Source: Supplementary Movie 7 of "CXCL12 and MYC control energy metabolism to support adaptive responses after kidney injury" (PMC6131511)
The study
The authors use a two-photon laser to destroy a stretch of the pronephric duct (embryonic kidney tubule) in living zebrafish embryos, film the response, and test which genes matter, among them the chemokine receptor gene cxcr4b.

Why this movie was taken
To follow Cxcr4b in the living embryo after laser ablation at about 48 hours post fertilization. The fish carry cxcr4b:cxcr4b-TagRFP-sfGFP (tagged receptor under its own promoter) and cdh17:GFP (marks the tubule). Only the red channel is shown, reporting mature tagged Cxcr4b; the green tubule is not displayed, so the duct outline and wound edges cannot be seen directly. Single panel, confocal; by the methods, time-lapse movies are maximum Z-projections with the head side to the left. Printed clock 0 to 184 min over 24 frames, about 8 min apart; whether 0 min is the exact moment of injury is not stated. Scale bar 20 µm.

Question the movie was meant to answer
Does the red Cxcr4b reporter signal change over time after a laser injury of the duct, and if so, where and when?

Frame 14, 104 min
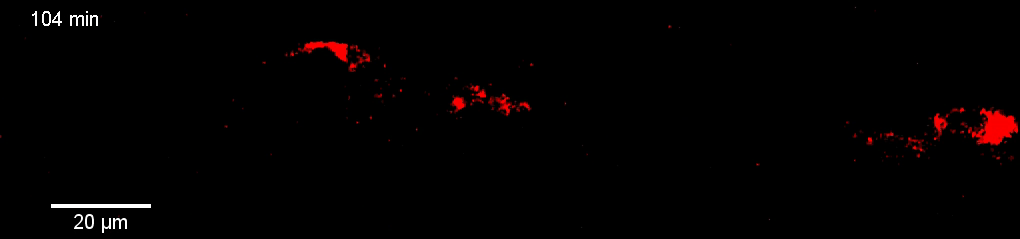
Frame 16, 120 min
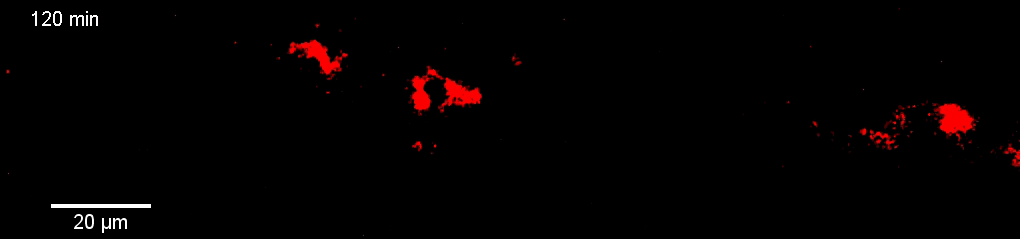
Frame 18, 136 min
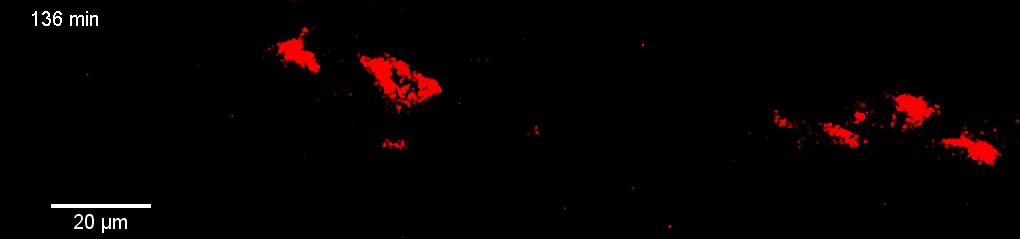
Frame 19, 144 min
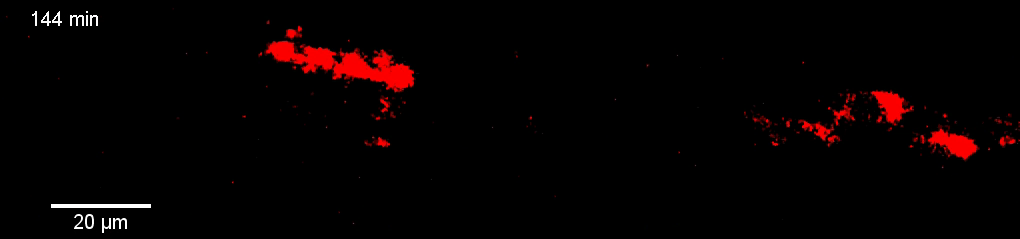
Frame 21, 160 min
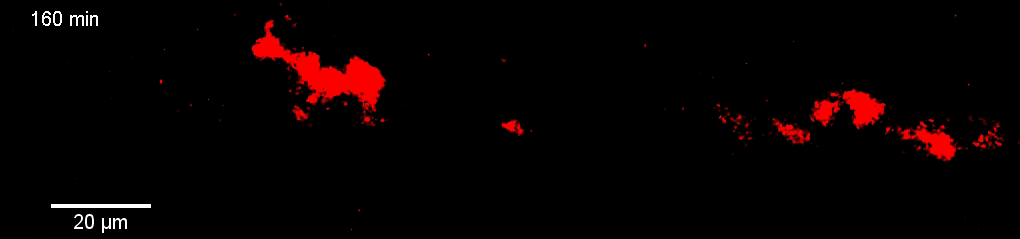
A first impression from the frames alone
Receptor is lopsided across the duct before the gap closes along only one margin. Seen: from 112-120 min, dense Cxcr4b bodies occupy one side of the leading region. A small weak group of puncta sits about 10-12 µm away across the duct axis and advances with it to 144 min. At 144 min the first bridge forms in line with the dense bodies, and the notes record an opening left at the other margin until 160 min. The weak group stays sparse until then. Inference: the receptor-rich side of the ring may supply the leader cells, so the asymmetry could predict where the bridge forms. Alternatively, receptor may simply pool wherever cells are already closest, or the weak group may be outside the duct wall.

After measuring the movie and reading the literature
Kidney tube gap closes first on receptor-rich side
In one injured zebrafish kidney tube the two cut ends first touched along the wall where the head-side stump had carried nearly all its visible Cxcr4b receptor, but the faint spots taken for the tube's receptor-poor side lie outside the tube.

No test here can show that receptor position causes or predicts closure: there is one embryo and one closure event, and no movie opened repeats it with this reporter.

The red-only movie hides the duct, so the first reader had to guess where its walls were. Movie 6 is the same recording with the duct in green; the red channels correlate at 0.97-0.99 in every frame. It settles the main point.

The sparse puncta about 10 µm below the tail-side bodies are real and move towards the head side with the advancing stump until 144 min. They are not the other margin of the duct. In 6 of 6 frames they lie 2.3-4.7 µm outside its outline, with green barely above background, 3-7 against 2-3 grey levels. A cxcr4b-expressing wandering cell or debris is the likely source; red, green-negative nuclei beside a cut duct in the file served as Movie 3 make a cell plausible, but identity is inferred.

The tail stump is also not plainly lopsided at 112-120 min. Its receptor sits mid-height after an earlier lower bias, and moves up by 136 min, when most is still in the middle third. The one-sided stump is the head one: in 10 of 10 frames from 64 to 136 min, 93-100% of its red near the cut lies in the top third of the duct.

The closure order is confirmed in the duct channel. At 136 min the median gaps are 8.6 µm (upper) and 8.4 µm (lower). At 144 min the upper is bridged by receptor-positive tissue while the lower is 9.8 µm; the lower is 6.0 µm at 152 and closed by 160 min. Near-equal medians argue against simple proximity, but the narrowest gap was 0.4-0.6 µm shorter on the upper side, so proximity is not excluded.

So the reader's geometry was wrong, and the warning that the weak group may lie outside the duct was right. What survives is that first contact ran between the receptor-bearing upper wall of the head stump and the receptor-positive tail tip, an outcome with an even chance of falling on that side. In Movie 1 the first link looks low, so there is no fixed upper rule.

The paper reports Cxcr4b induction at the leading ends and increasing signal as they approach. Fig. 5a displays the asymmetry and the off-duct spots without comment. Sector bias with first contact was not found in the papers searched. Interest is modest: a hypothesis for 3D imaging, not a finding.

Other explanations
1. The first reader's version, a receptor-poor opposite margin on the tail stump: rejected (about 3%), because the weak group is off the duct in 6 of 6 frames.
2. Contact simply happens, or receptor pools, where the ends are closest (about 25%). Against: median gaps were near equal at 136 min (8.6 vs 8.4 µm; 7.0 vs 6.8 at threshold 20), the lower was nearer at 120 min (11.6 vs 13.4), and head-stump bias was present when the gap was tens of µm wide. For: the narrowest upper gap at 136 min was 0.4-0.6 µm shorter than the narrowest lower gap, and the upper margin was nearer at 104 min (15.2 vs 18.4). The 3D gap is unknown.
3. Coincidence (about 30%): with two visible margins, the receptor-rich one bridges first half the time by chance.
4. Marker effect: receptor sfGFP could add green at the red bridge. Unlikely to create it, since off-duct red shows almost no green and the lower margin closes with mostly red-free green.
5. View effect: the head stump balloons around a lumen, so its upper wall may simply be where one labelled cell sits in projection. Open.
Rivals 2-5 concern (b) and overlap.

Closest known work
Nearest, opened: PMC6131511 (the source). Same recording; leading-end Cxcr4b up-regulation and repair failure with dorsal pouches in mutants (the legend ties the pouches to cxcl12a mutants). Left as new: only the position of the receptor around the head stump and the order of margin closure, in one embryo.
PMC9455417 (opened, keyword passages): same injury model; lamellipodia and filopodia in leading cells and an 80 µm gap bridged in about 2 h; no receptor position found.
PMC4092191 (opened, keyword passages): collective migration closes laser gaps with basement membrane and neighbouring cells preserved; no Cxcr4b or margin order in the passages seen.
PMC9322613 (opened, keyword passages): nucleotide signals in the same repair; no receptor asymmetry found.
PMC1847803 (not opened, abstract opening only): cxcr4b expressed in migrating lateral line cells and down-regulated in trailing ones: front-back rather than side to side.
PMC6684839 (not opened, abstract opening only): Cxcl12/Cxcr4 retains neutrophils at zebrafish inflammatory sites; a lead for off-duct red cells, not a test.

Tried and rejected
Weak group as duct margin: rejected by the green channel. Tail-stump asymmetry at 112-120 min: rejected by half and third scoring. Nearest margin bridges first: not supported by median gaps at thresholds 20 and 40, but narrowest gaps lean slightly to the upper side, so not excluded. Thresholds 80 and 120 were discarded because they cut holes in dim duct. Sector values after contact (frame 19 on) in a check were discarded because the edge finder no longer locates a gap. Contact order in Movie 3 was not scored: a tilted 3D render with track overlays. One view call failed because the movie had not been opened.

